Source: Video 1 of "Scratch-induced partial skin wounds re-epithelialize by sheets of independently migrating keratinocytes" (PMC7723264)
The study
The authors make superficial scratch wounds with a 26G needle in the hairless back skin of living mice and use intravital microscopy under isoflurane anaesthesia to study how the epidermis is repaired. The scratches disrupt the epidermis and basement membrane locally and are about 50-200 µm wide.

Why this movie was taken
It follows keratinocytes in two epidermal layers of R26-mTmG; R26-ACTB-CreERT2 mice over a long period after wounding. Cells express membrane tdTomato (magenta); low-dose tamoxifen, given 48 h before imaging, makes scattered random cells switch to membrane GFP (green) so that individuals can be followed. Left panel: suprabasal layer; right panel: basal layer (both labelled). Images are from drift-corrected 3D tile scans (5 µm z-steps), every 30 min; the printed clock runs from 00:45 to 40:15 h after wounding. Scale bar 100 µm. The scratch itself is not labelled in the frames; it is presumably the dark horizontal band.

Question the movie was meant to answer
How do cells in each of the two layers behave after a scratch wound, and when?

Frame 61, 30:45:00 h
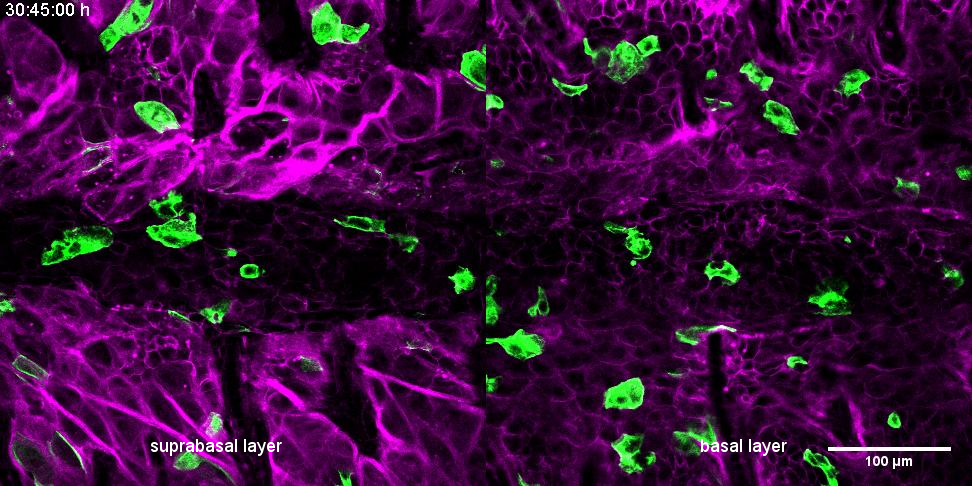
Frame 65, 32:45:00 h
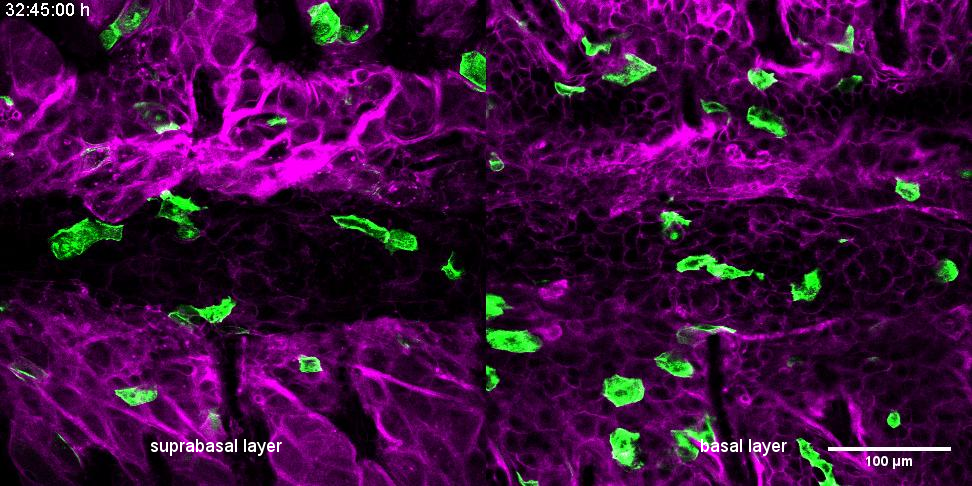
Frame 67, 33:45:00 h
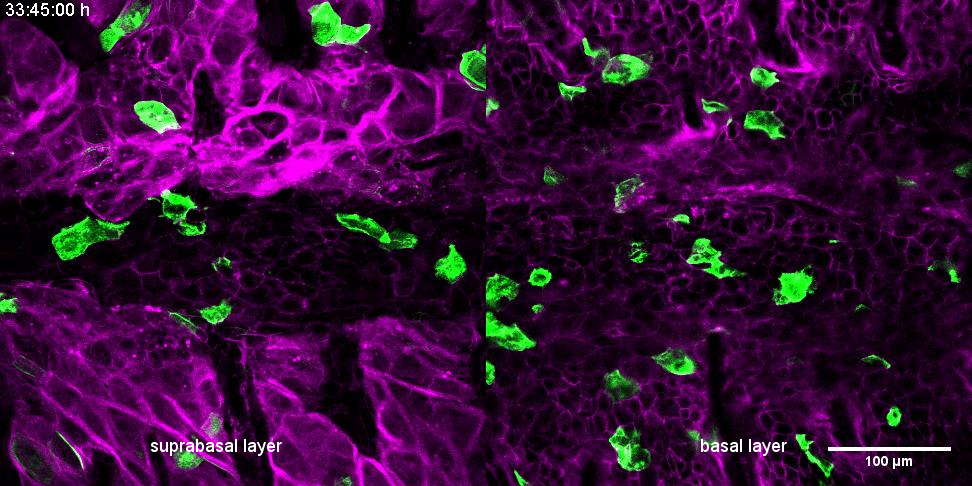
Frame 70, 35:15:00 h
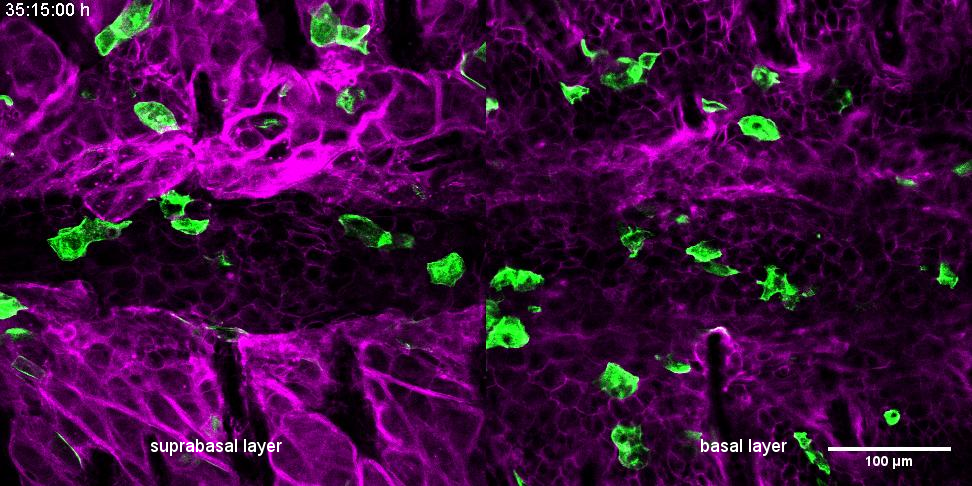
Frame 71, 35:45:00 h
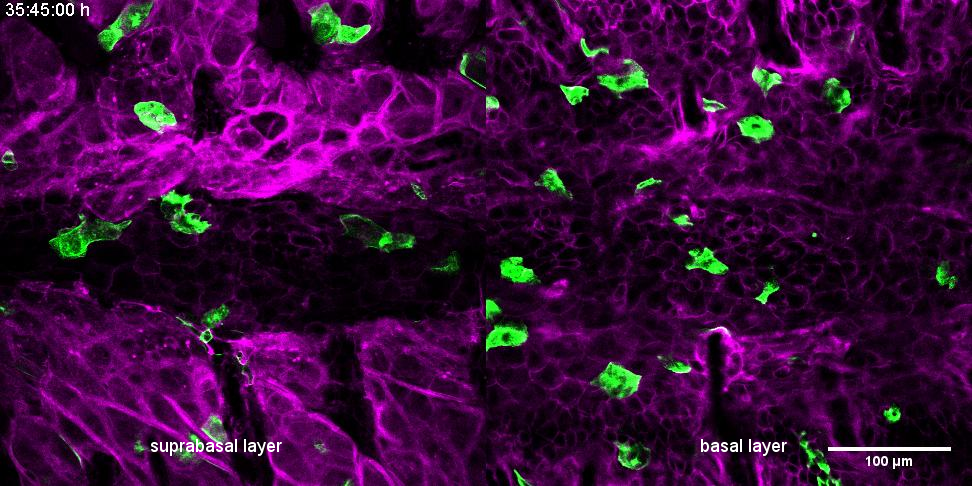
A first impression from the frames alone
After closure, basal cells in the new cover slide along the wound axis beneath upper cover cells that stay still. Seen: one large GFP basal cell in the cover can be followed through closely spaced positions from 29:45 to 40:15. It travels roughly 60-70 µm almost parallel to the scratch (about 6 µm/h by eye). A second GFP profile nearer the middle shifts in the same direction by about 20-30 µm. Over 32:45-40:15 the spread GFP profiles in the suprabasal plane of the cover keep their positions within a few µm. The notes described a single 10-15 µm slip and called it restlessness; the accumulated path looks directed. Inference: once movement across the wound is blocked, it may be redirected along the wound, and the new epidermis may already be two mechanically separate layers that shear past each other. The followers below the wound still moved perpendicular to the scratch in part of this period, so closure would not be the end of migration. Caveat: half-hourly sampling, and the cell changes outline and plane, so identity is probable rather than certain.

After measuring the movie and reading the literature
Some deep skin cells keep sliding after closure
In the one mouse scratch wound that could be examined, bottom-layer cells at one end of the newly closed gap kept sliding lengthwise for about eight hours, while the layer just above them was almost still for most of that time.

This rests on one wound: none of the three other movies shows a closed cover, and neither cause nor generality could be tested.

The first reader saw a labelled basal cell slide along the scratch after closure beneath upper cells that stayed put. The cell is real: found in 22 of 22 frames, it travels 70 µm leftward with no net movement across the wound, mostly by frame 71. Of six basal green profiles followed in or beside the cover, three moved left more than 15 µm and three did not. Unlabelled neighbours in the right part of the cover move the same way, about 8 µm/h at frames 58-62, 7 at 63-68, 3 at 69-74 and none after. Farther left there is no such flow, so this is a local stream, not a property of the whole cover.

In the same windows the suprabasal plane is nearly still from frame 63 (difference 7.1 µm/h at 63-68, then 3.3). An injected shift would have been detected there, and the flanks do not drift. Green upper cells fit less neatly: over frames 65-80 two of four stay within about 3 µm, one shifts about 7, one about 13 as it fades; the edge profiles move alike in both planes. A velocity difference between planes is therefore seen; mechanical separation is not.

The reader proposed that blocked cells turn along the wound. Against this, the basal hole had already been losing ground mainly on its right side (border x 439 to 385, frames 52-56), cells are seen entering there, and one green profile came left before stopping in the upper plane. I favour a decaying continuation of this end-on closure. Evidence against my reading: bulk flow before closure was too erratic to confirm it; the upper plane's hole closed from both ends and earlier, so timing may explain part of the difference; and a poor cell count gave no sign of crowding. Redirection remains possible at about 20%.

The paper reports basal cells under static suprabasal cells on the flanks; Fig 2D stops at 24.75 h, Fig 2H shows undiscussed sideways displacement before closure, Fig 6 ends when fronts meet. Cultured sheets that collide unevenly also keep moving for 15-20 h and then stop (PMC9276766). What remains new is a two-layer, in vivo instance in one wound, worth checking in the original z-stacks of other wounds.

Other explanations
1. Movement blocked across the wound is redirected along it (first reader): about 20%. For: steady basal flow is measured only from about closure onward. Against: the basal hole's right border and one GFP profile moved left before closure; the flow is local and convergent.
2. Entry from the right is simply oblique flank migration whose source is out of frame: about 10%. For: right lower margin moves left and up (-4.5, -4.8 µm/h at frames 57-62). Cannot be excluded; it overlaps with the main explanation.
3. Drift or registration error: under 3%. Flanks do not shift along x.
4. Main track made of several cells appearing in turn: about 5%. Against: 22 consecutive positions and unlabelled neighbours moving alike.
5. Whole cover moves together: partly true at frames 57-62 (suprabasal -2.9 on average, up to about -11 µm/h in one window); not at frames 63-74, where an injected shift is detectable.
6. Two mechanically separate layers: untested. Only a velocity difference is seen, and it vanishes by frames 75-80.

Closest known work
Nearest opened for the biology: PMC7723264 (source). Same: basal cells glide under static suprabasal cells on the flanks. Left as new: the same relation inside the new cover, after closure, along the scratch, with a decay time.
Nearest opened for the motion: PMC9276766 (Heinrich 2022; passages). Same: asymmetric collision of two sheets is followed by directed motion for 15-20 h that then stops. Different: cultured monolayers, motion along the collision axis, no second layer, cause (density) tested there and not here.
PMC11449448 (Drosophila wing wound; passages): radial velocity about the wound; the passages read do not report directed flow along the wound after closure.
PMC7614165 (zippering; abstract opening only): unidirectional closure, neural tube.
Park 2017 (PMC5581297): not available, unchecked.

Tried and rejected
First flow script returned nothing because of a contrast threshold; replaced and controlled. Large-window phase correlation averaged a non-uniform field. Bulk flow before frame 57 was erratic and is not used as proof. Dark-hole areas before frame 52 are unreliable (frame 51 is dim). Watershed density was poor by eye; its counts showed no lasting rise in the right cover (46-63 per 10,000 µm² at frames 58-72, 43-50 at frames 73-80), which gives no support to crowding but cannot exclude it. Several suprabasal nearest-object tracks jump when outlines fade.

